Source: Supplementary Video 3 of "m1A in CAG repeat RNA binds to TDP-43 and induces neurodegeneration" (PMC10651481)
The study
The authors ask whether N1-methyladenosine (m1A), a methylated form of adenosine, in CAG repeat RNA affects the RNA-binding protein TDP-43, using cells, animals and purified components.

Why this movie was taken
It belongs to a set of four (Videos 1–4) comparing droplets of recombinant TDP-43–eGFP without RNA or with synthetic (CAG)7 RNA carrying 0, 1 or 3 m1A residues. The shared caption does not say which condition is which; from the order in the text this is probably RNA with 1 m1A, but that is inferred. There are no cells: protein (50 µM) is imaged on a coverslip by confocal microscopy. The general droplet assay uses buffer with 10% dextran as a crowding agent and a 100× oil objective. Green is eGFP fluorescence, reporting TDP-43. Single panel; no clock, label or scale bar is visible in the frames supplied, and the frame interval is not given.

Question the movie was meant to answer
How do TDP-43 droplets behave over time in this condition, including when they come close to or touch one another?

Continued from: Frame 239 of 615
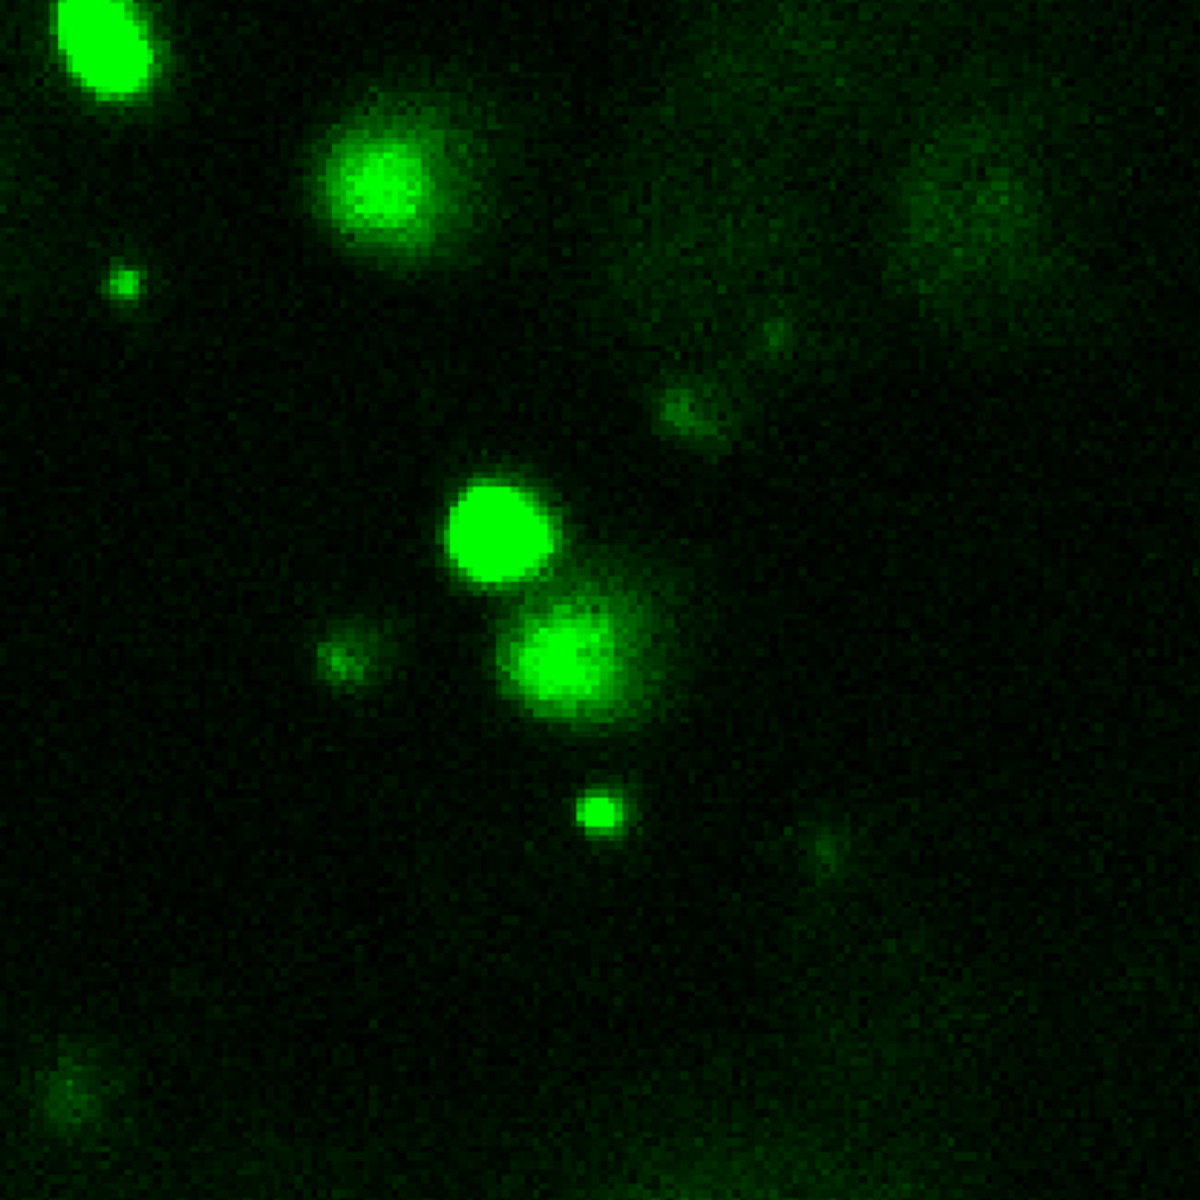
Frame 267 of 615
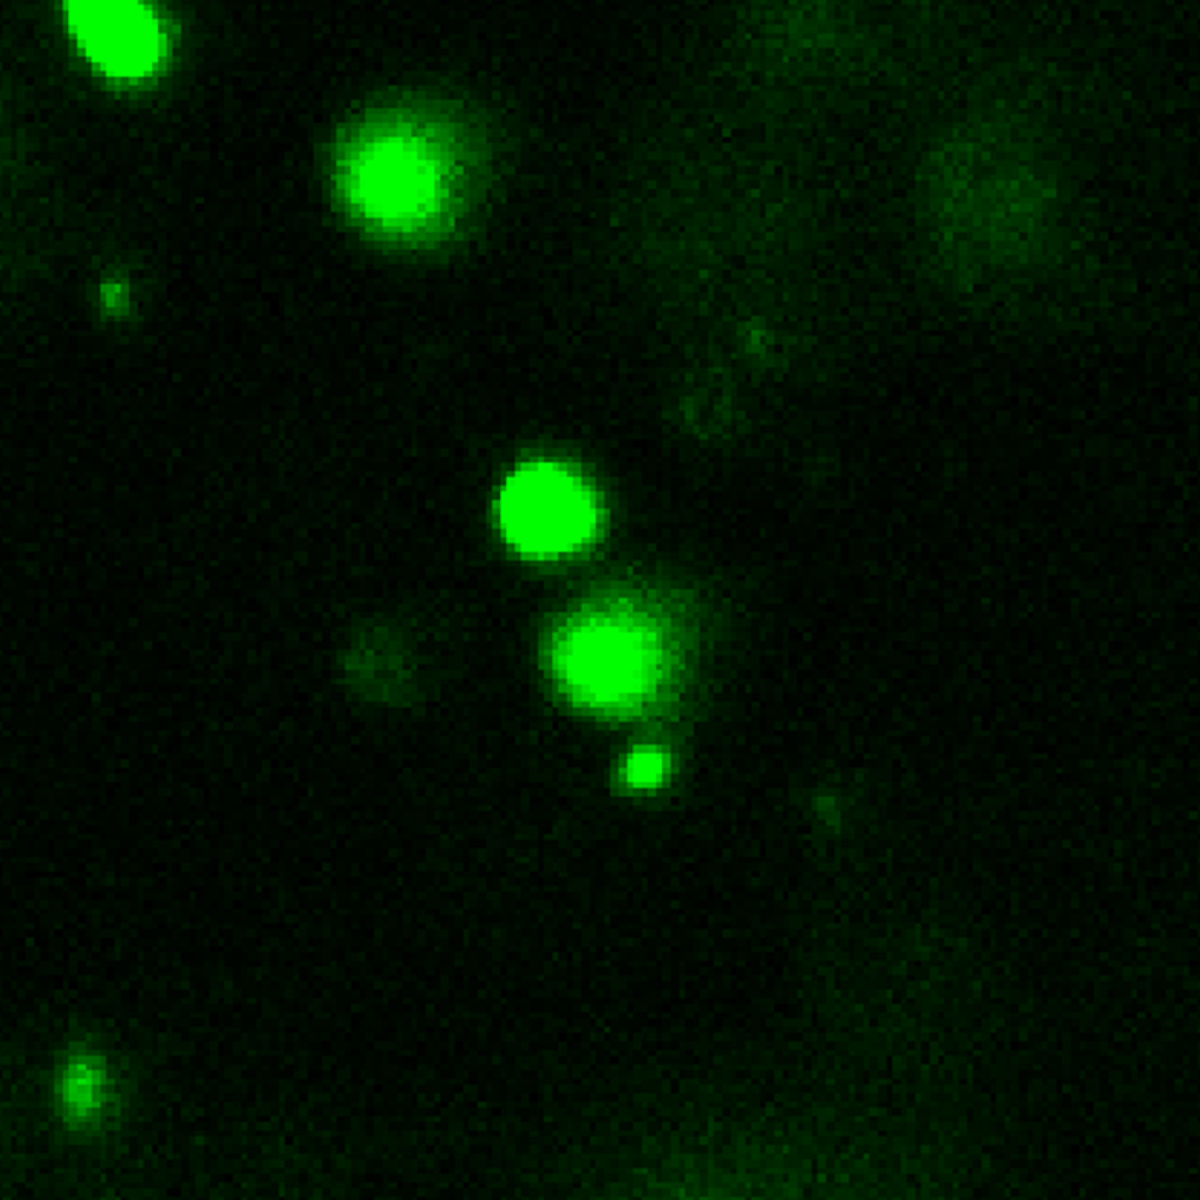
The two large TDP-43 condensates are moving apart again without having fused. Solution reopens between them in steps, with no strand left joining them, so their near-overlap was probably a pass at different heights rather than an adhesive contact. This supports the earlier reading that the absence of fusion said nothing about gel-like behaviour.

A new encounter is now forming. The small body beneath the pair moves up toward the larger droplet, mostly in the second half of the interval, while the larger one hardly moves that way. The small body now lies at the edge of the larger one's halo, but no bright neck joins them. A smaller droplet diffuses faster, so Brownian motion could close this gap, with or without local flow.

The larger droplet and the hazy one farther off regain bright cores as a small neighbour fades and a distant one sharpens, which still suggests droplets at different depths crossing focus.

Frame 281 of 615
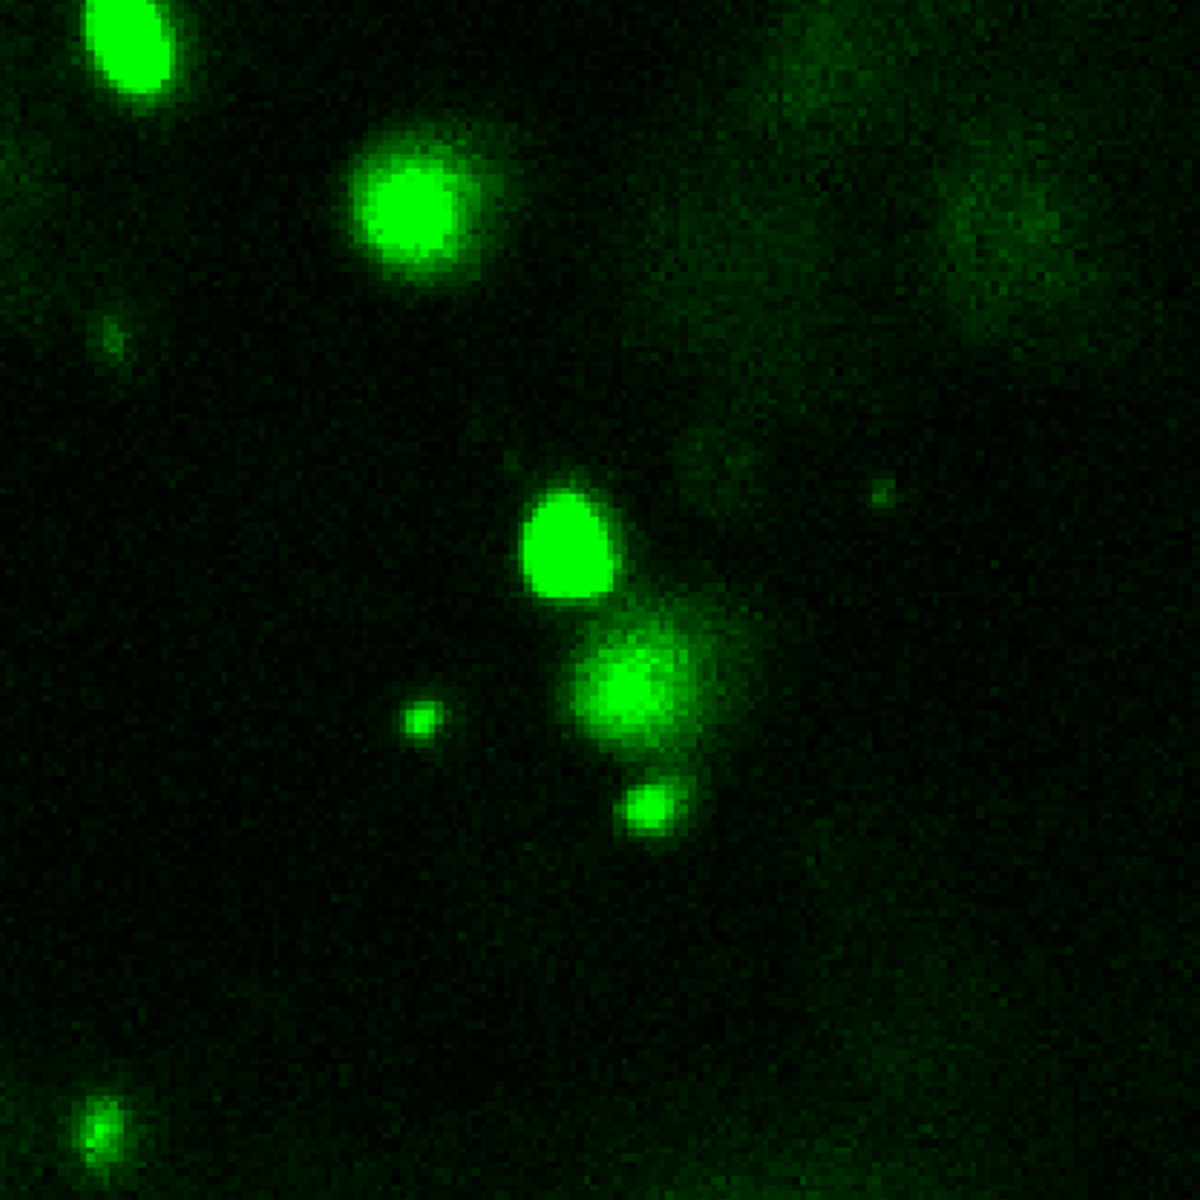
The encounter between the small TDP-43 condensate and the larger droplet has stalled without fusion. The small body slides sideways beneath its neighbour at about the same distance, and no bright neck links them, so Brownian motion explains its earlier approach better than attraction. Most in-focus droplets shift the same way, so flow or stage drift carries the field along while small bodies add their own steps.

The larger droplet dims and blurs as a faint haze beside it contracts into a sharp, bright spot. That haze was probably a small droplet outside the focal plane, now entering it; rapid gathering of dispersed protein would be a less likely cause. Another speck appears farther off and should not be taken as nucleation.

The upper droplet again turns egg-shaped, with a flatter side toward the larger one. Without a visible shared interface, and given its earlier reversible changes made without contact, a change in depth or orientation remains likelier than contact flattening. Liquidity is still untested.

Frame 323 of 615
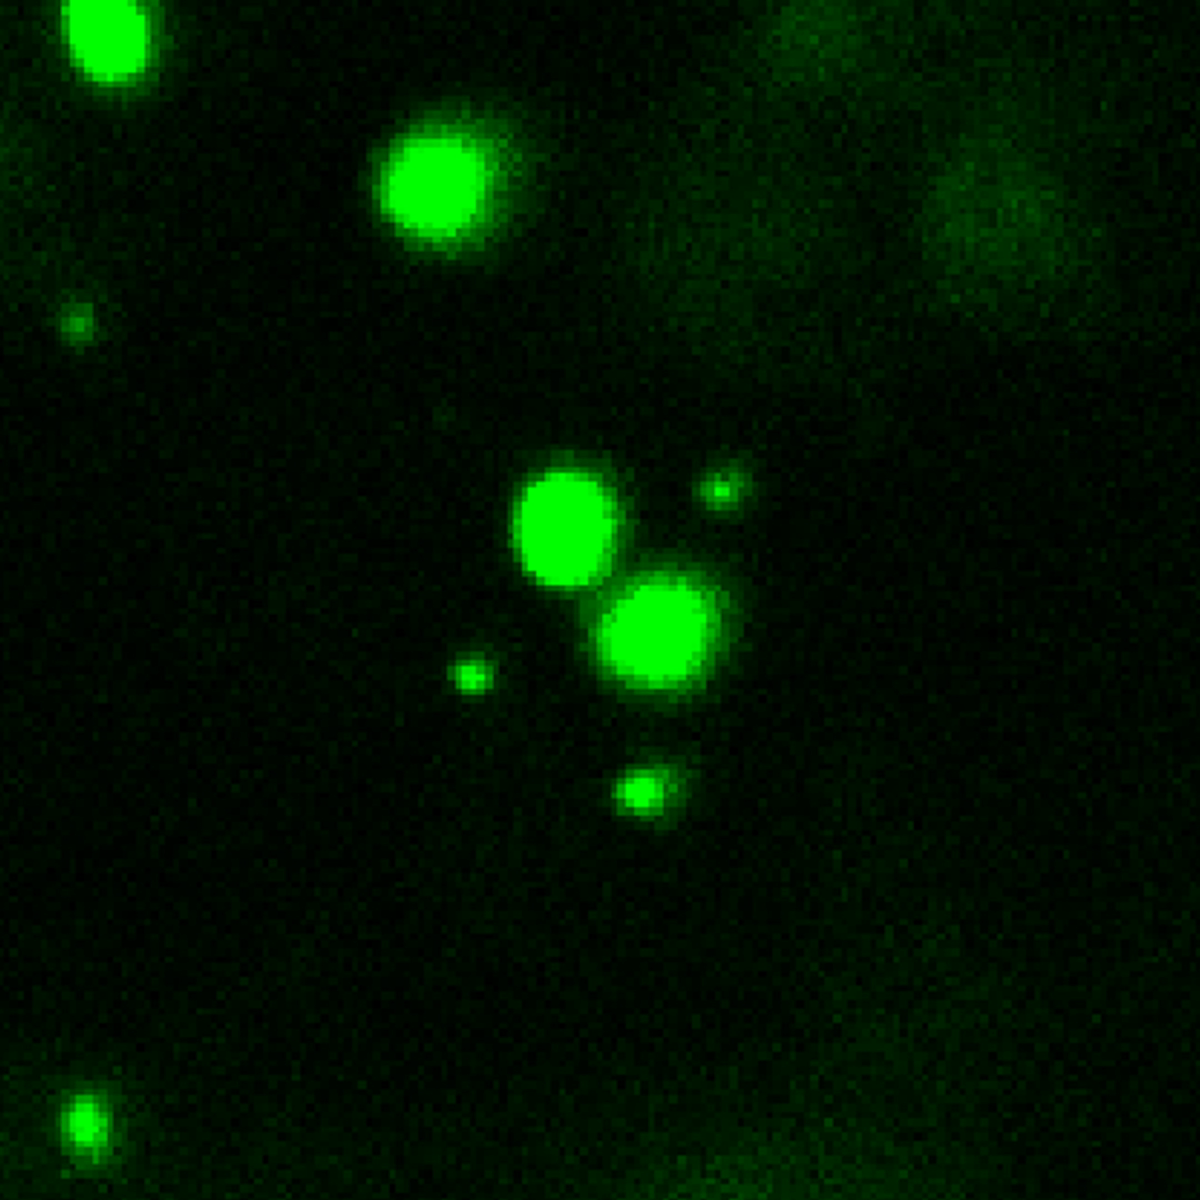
The two large TDP-43 condensates now lie almost edge to edge, with both in or near focus, yet they still have not fused. Their spacing closes by about a fifth first, while the larger one is still blurred. The larger one then regains a sharp, bright core at that close spacing, and the gap opens slightly by the end. Only a dim band, probably overlapping blur, spans the gap, with no bright neck. A height difference now explains their separation less well, but a thin layer of solution could still prevent contact, so gel-like behaviour remains unproven.

The upper droplet loses its flat side while its partner comes closer, the opposite of contact flattening, but stays elongated throughout. That points to its depth or orientation rather than to a force from its neighbour.

The small body beneath falls farther behind the larger droplet, so that encounter has ended without adhesion. Another small droplet moves toward the pair late on, as Brownian motion allows. A haze beside the upper droplet contracts into a compact spot, again probably a droplet entering focus rather than nucleation.

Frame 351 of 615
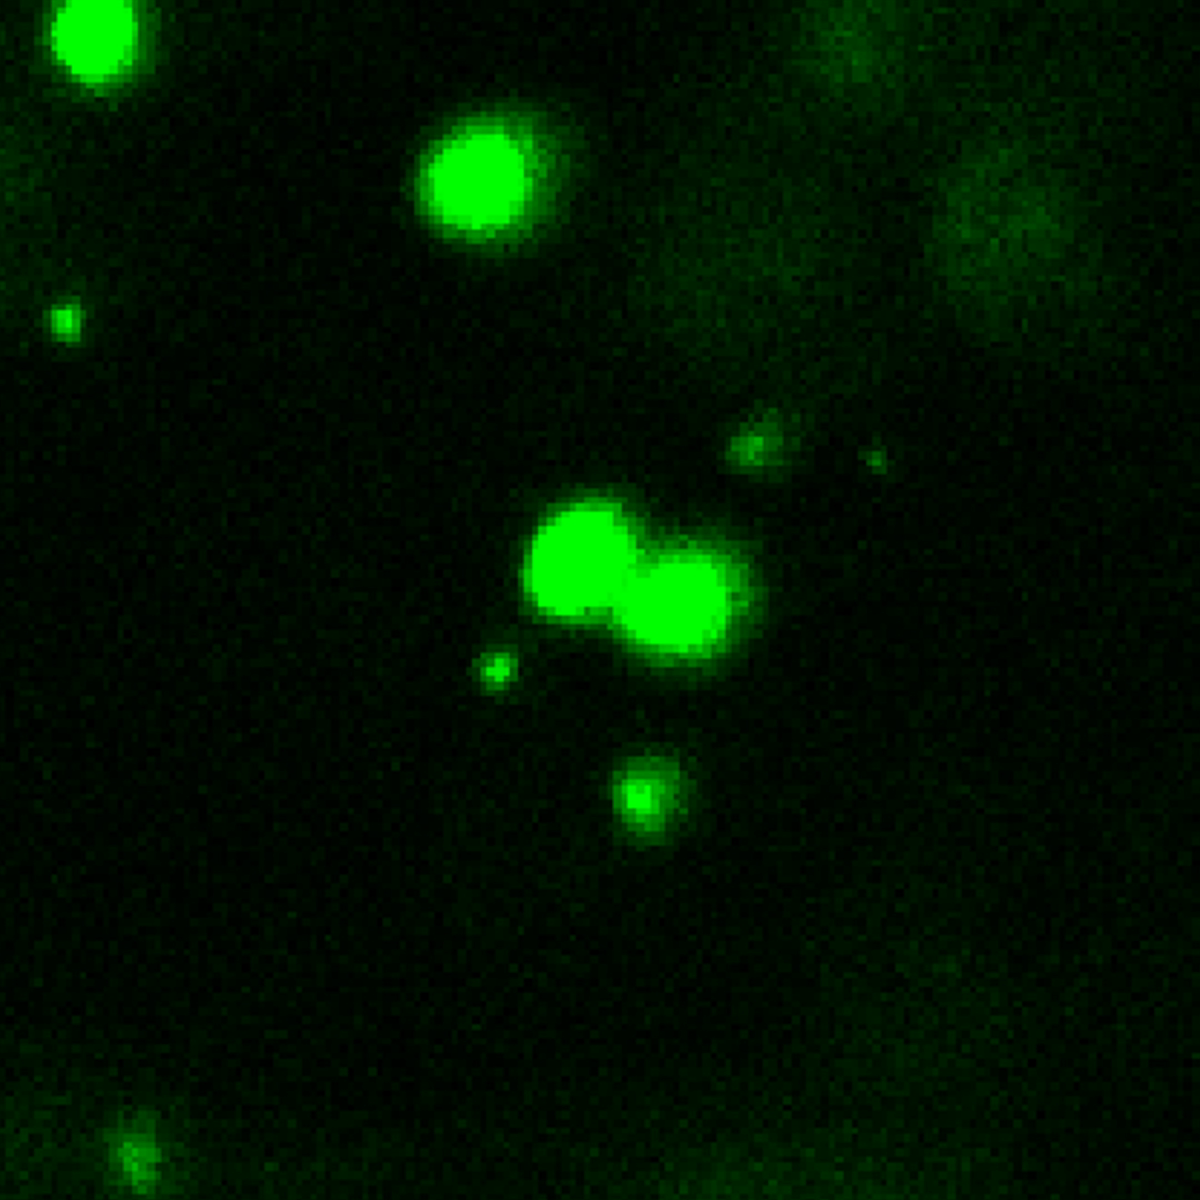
The two large TDP-43 condensates have now closed their gap and probably touch, giving the clearest chance so far for surface tension to merge them. Their centres draw together throughout the interval, and the dim band between them becomes a bright bridge nearly as intense as the droplets, stronger than in any earlier approach. The pair also pivots, the larger droplet swinging up beside its partner, so contact comes with rotation or sliding.

Fusion is not established. Both droplets keep their rounded outlines, with notches on either side of the join. This fits the first moments of coalescence, adhesion without mixing, or overlap at slightly different heights, since the larger one is still haloed; near-saturated eGFP signal hides any thin boundary. A liquid pair should lose the notches and round up, whereas a gel-like pair would stay two-lobed.

Elsewhere, droplets move in differing directions, so stage drift alone cannot explain the encounter; Brownian motion and local flow remain likely.

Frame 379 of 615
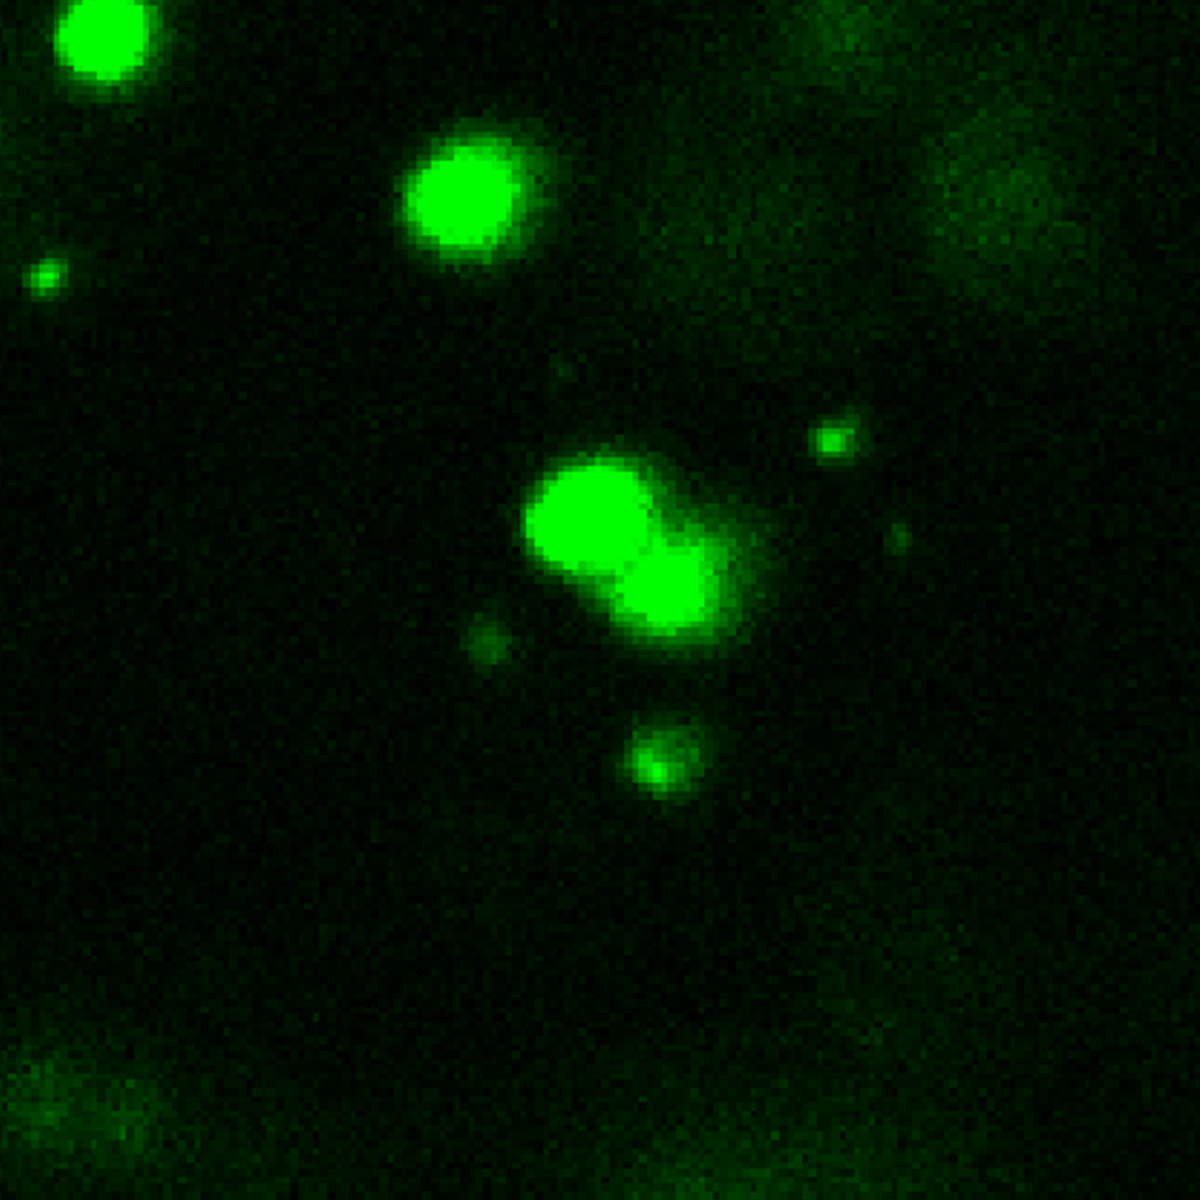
The two large TDP-43 condensates remain a two-lobed pair and have not coalesced, although they are still close enough to touch. Their centres move slightly apart and then close again as the pair pivots back the way it came, the larger droplet dropping once more beneath its partner. The bright join seen earlier fades to a dim seam, then brightens without the notches filling in. A growing liquid neck should widen rather than weaken, so my earlier bridge was probably overlapping blur or brief contact, not the start of fusion. The reversed turn also argues against a rigid bond that fixed the pair's rotation.

The larger droplet dims and blurs midway, then regains a smaller bright core inside a lopsided halo, while its partner stays sharp and looks broader. This could suggest protein passing between them, but without a persistent neck, a changing height difference explains it better. Contact is therefore still uncertain: stacked droplets or a thin layer of solution between them would look like this, as would gel-like sticking.

Small droplets nearby drift separately; one sharpens while another fades, consistent with independent movement through focus.

